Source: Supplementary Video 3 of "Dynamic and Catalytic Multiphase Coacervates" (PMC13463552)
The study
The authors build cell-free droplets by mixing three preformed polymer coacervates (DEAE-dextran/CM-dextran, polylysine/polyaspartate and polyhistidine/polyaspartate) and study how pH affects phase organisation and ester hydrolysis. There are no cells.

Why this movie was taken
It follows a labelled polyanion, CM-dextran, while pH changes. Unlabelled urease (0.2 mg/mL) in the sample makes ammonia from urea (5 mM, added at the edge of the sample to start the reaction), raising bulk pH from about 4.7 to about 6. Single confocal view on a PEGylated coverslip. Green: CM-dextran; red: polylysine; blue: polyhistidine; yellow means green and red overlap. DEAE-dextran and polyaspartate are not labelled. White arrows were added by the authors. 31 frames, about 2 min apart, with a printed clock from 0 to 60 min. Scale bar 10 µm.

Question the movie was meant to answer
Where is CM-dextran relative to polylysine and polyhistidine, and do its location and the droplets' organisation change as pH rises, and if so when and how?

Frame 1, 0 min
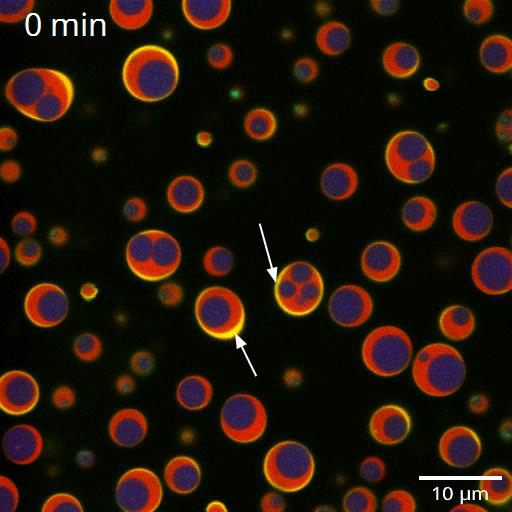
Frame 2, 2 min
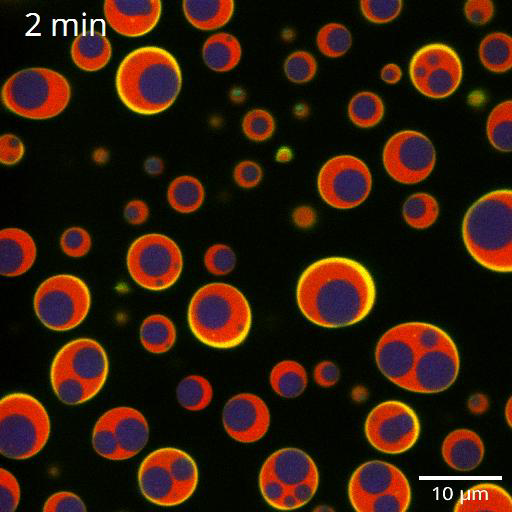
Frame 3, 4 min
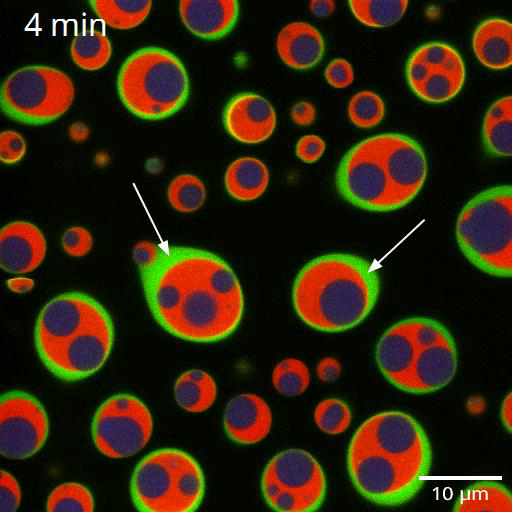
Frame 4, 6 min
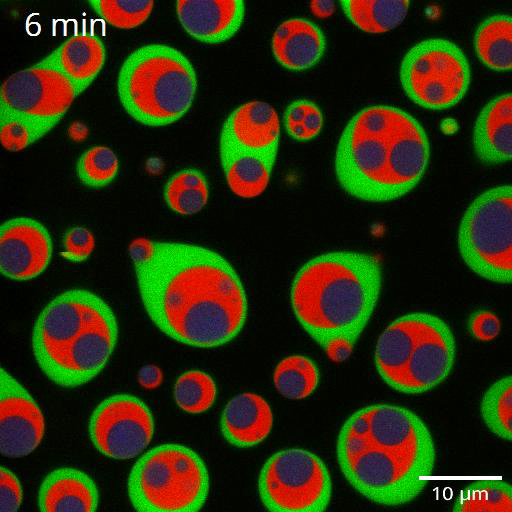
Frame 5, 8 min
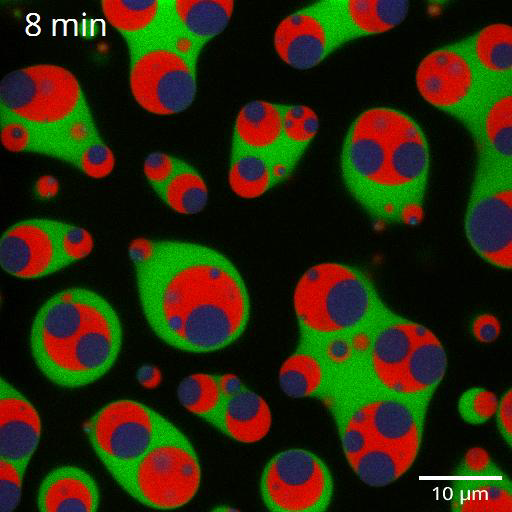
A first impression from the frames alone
Abrupt switch from a polylysine-rich outer layer to a CM-dextran-rich liquid within about one frame interval. Seen: at 2 min the rims carry both polylysine and CM-dextran. At 4 min most rims have lost most of their polylysine and thickened. By 6 min they are thick, nearly polylysine-free liquid, and the inner polylysine has lost about half of its CM-dextran. Such a fast, near-synchronous change looks more like crossing a phase boundary than gradual repartitioning. Inference: ionising carboxylates may change which polyanion pairs with polylysine, so two polylysine phases become one polylysine phase plus a dextran phase. Local pH is not shown.

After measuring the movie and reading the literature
Rising pH swaps a droplet's outer layer
As urease raises the pH, the polylysine-and-dextran skin of these synthetic droplets gives way within about four minutes to a dextran-rich liquid, a change the authors already describe in their movie legend.

The decisive tests are missing: fixed pH steps between 4.7 and 5.7, faster imaging, local pH, and urea without urease. The composition change below is seen; a phase boundary and its cause are inferred.

The droplets begin as nested liquids: a polyhistidine core, a polylysine layer, and a skin rich in polylysine and CM-dextran. Urease then raises the pH. In this one field, polylysine in the rim relative to the same droplet's interior falls from 0.89 at 2 min (26 droplets) to 0.46 at 4 min (15), 0.11 at 6 min (18) and 0.05 at 8 min (9). Thick rims go from red plus green to nearly pure green. Interior red is stable and the label is Alexa 488, so bleaching, gain or dye response to pH do not explain this. The reader's account needs three corrections: the switch takes two intervals, droplets differ widely at 4 min, and the interior keeps its CM-dextran until 4 min before losing about half by 6 min.

Speed cannot show a threshold, because bulk pH climbs 0.25 to 0.3 units per frame then. Spatial evidence is better but thin. One of 32 objects at 4 min clearly carries old yellow liquid inside new green liquid, and 8 of 32 show excess yellow, against 3 of 30 at 6 min. Fusion could produce the clear case. In Video 1, DEAE-dextran appears outside droplets that still show two polylysine layers. Against a sharp boundary, most rims at 4 min are intermediate, the reverse movie is smooth over more than 20 min with its green fading steadily, and Video 1 loses contrast gradually. I put replacement of one phase by another at about 65%.

The proposed partner exchange is half supported. In Video 4 polyaspartate in the outer layer drops from 194 to 51 in one interval, but CM-dextran falls too, the middle layer does not brighten, and total signal in the plane halves. Carboxylate ionisation was not tested; the authors favour loss of polyhistidine charge.

The event is already published with the movie. Its legend gives the replacement at 4 min, the text calls it progressive, and Supplementary Fig. 24b plots 0, 8 and 60 min. Enzyme-driven crossing of a coacervation boundary is known from PMC8179374, and regime changes in multiphase droplets from PMC9828839. What remains is a measured time course and a possible brief coexistence in one clear droplet: real, ordinary for this system, of modest interest.

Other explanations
1. Gradual repartitioning in one persisting layer, made to look fast by a fast pH ramp: about 30%. For: intermediate rims at 4 min, steady green fall in Video 2, gradual loss of red contrast in Video 1. Against: the one clear two-layer droplet and the order of events in Video 1.
2. Display, bleaching, focus or dye response to pH: under 5%. Interior red is stable and Alexa 488 is little affected by pH. Settling and fusion change the droplet population between frames, and some droplets differ from frame to frame; this weakens per-droplet claims but does not produce the shift in the whole field.
3. Cause: polyhistidine deprotonation and self-association releasing polyaspartate (authors) against carboxylate ionisation (first reader). Not separable here. The ATP version does not reorganise with pH, which favours a polyhistidine/polyaspartate role.
4. Dilution or salt change from the added urea solution: about 5% as the main cause. No urea-only movie; the reverse change with glucose oxidase makes it unlikely.

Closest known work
Nearest: PMC13463552, the source paper (opened), same event in the same movie. Left unreported there, as far as read: the numbers for 2-6 min, the interior losing CM-dextran later than the rim switches, and possible brief coexistence of old and new layers in 1 clear droplet.
Nearest other paper: PMC8179374 (opened, passages): glucose oxidase/DEAE-dextran coacervates form and dissolve over a narrow pH range under enzyme-driven pH change and sort into multiphase droplets; same principle, no polylysine/CM-dextran swap.
PMC9828839 (opened, passages): fuelled two-polyanion multiphase droplets move between regimes of a phase diagram, with some transitions only under kinetic control; different chemistry.
PMC12716314, PMC12462745 (openings only): other pH-driven reorganisation of multiphase coacervates.

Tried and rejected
Red-versus-green pixel histograms: show the shift, but phases too blurred to count as clusters. A fixed yellow threshold for coexistence (7 of 37 objects with both colours at 4 min) overlaps red-green blur, so it was replaced by an excess-over-mixing-line test, itself only suggestive. Three profiles in a check were not used for the layer: 0 min (thin side chosen), 4 min at (336,300) (crosses a white arrow), and the interior green values, since some rays run through polyhistidine cores. Video 4 fading after 14 min and its black last frames were not interpreted.

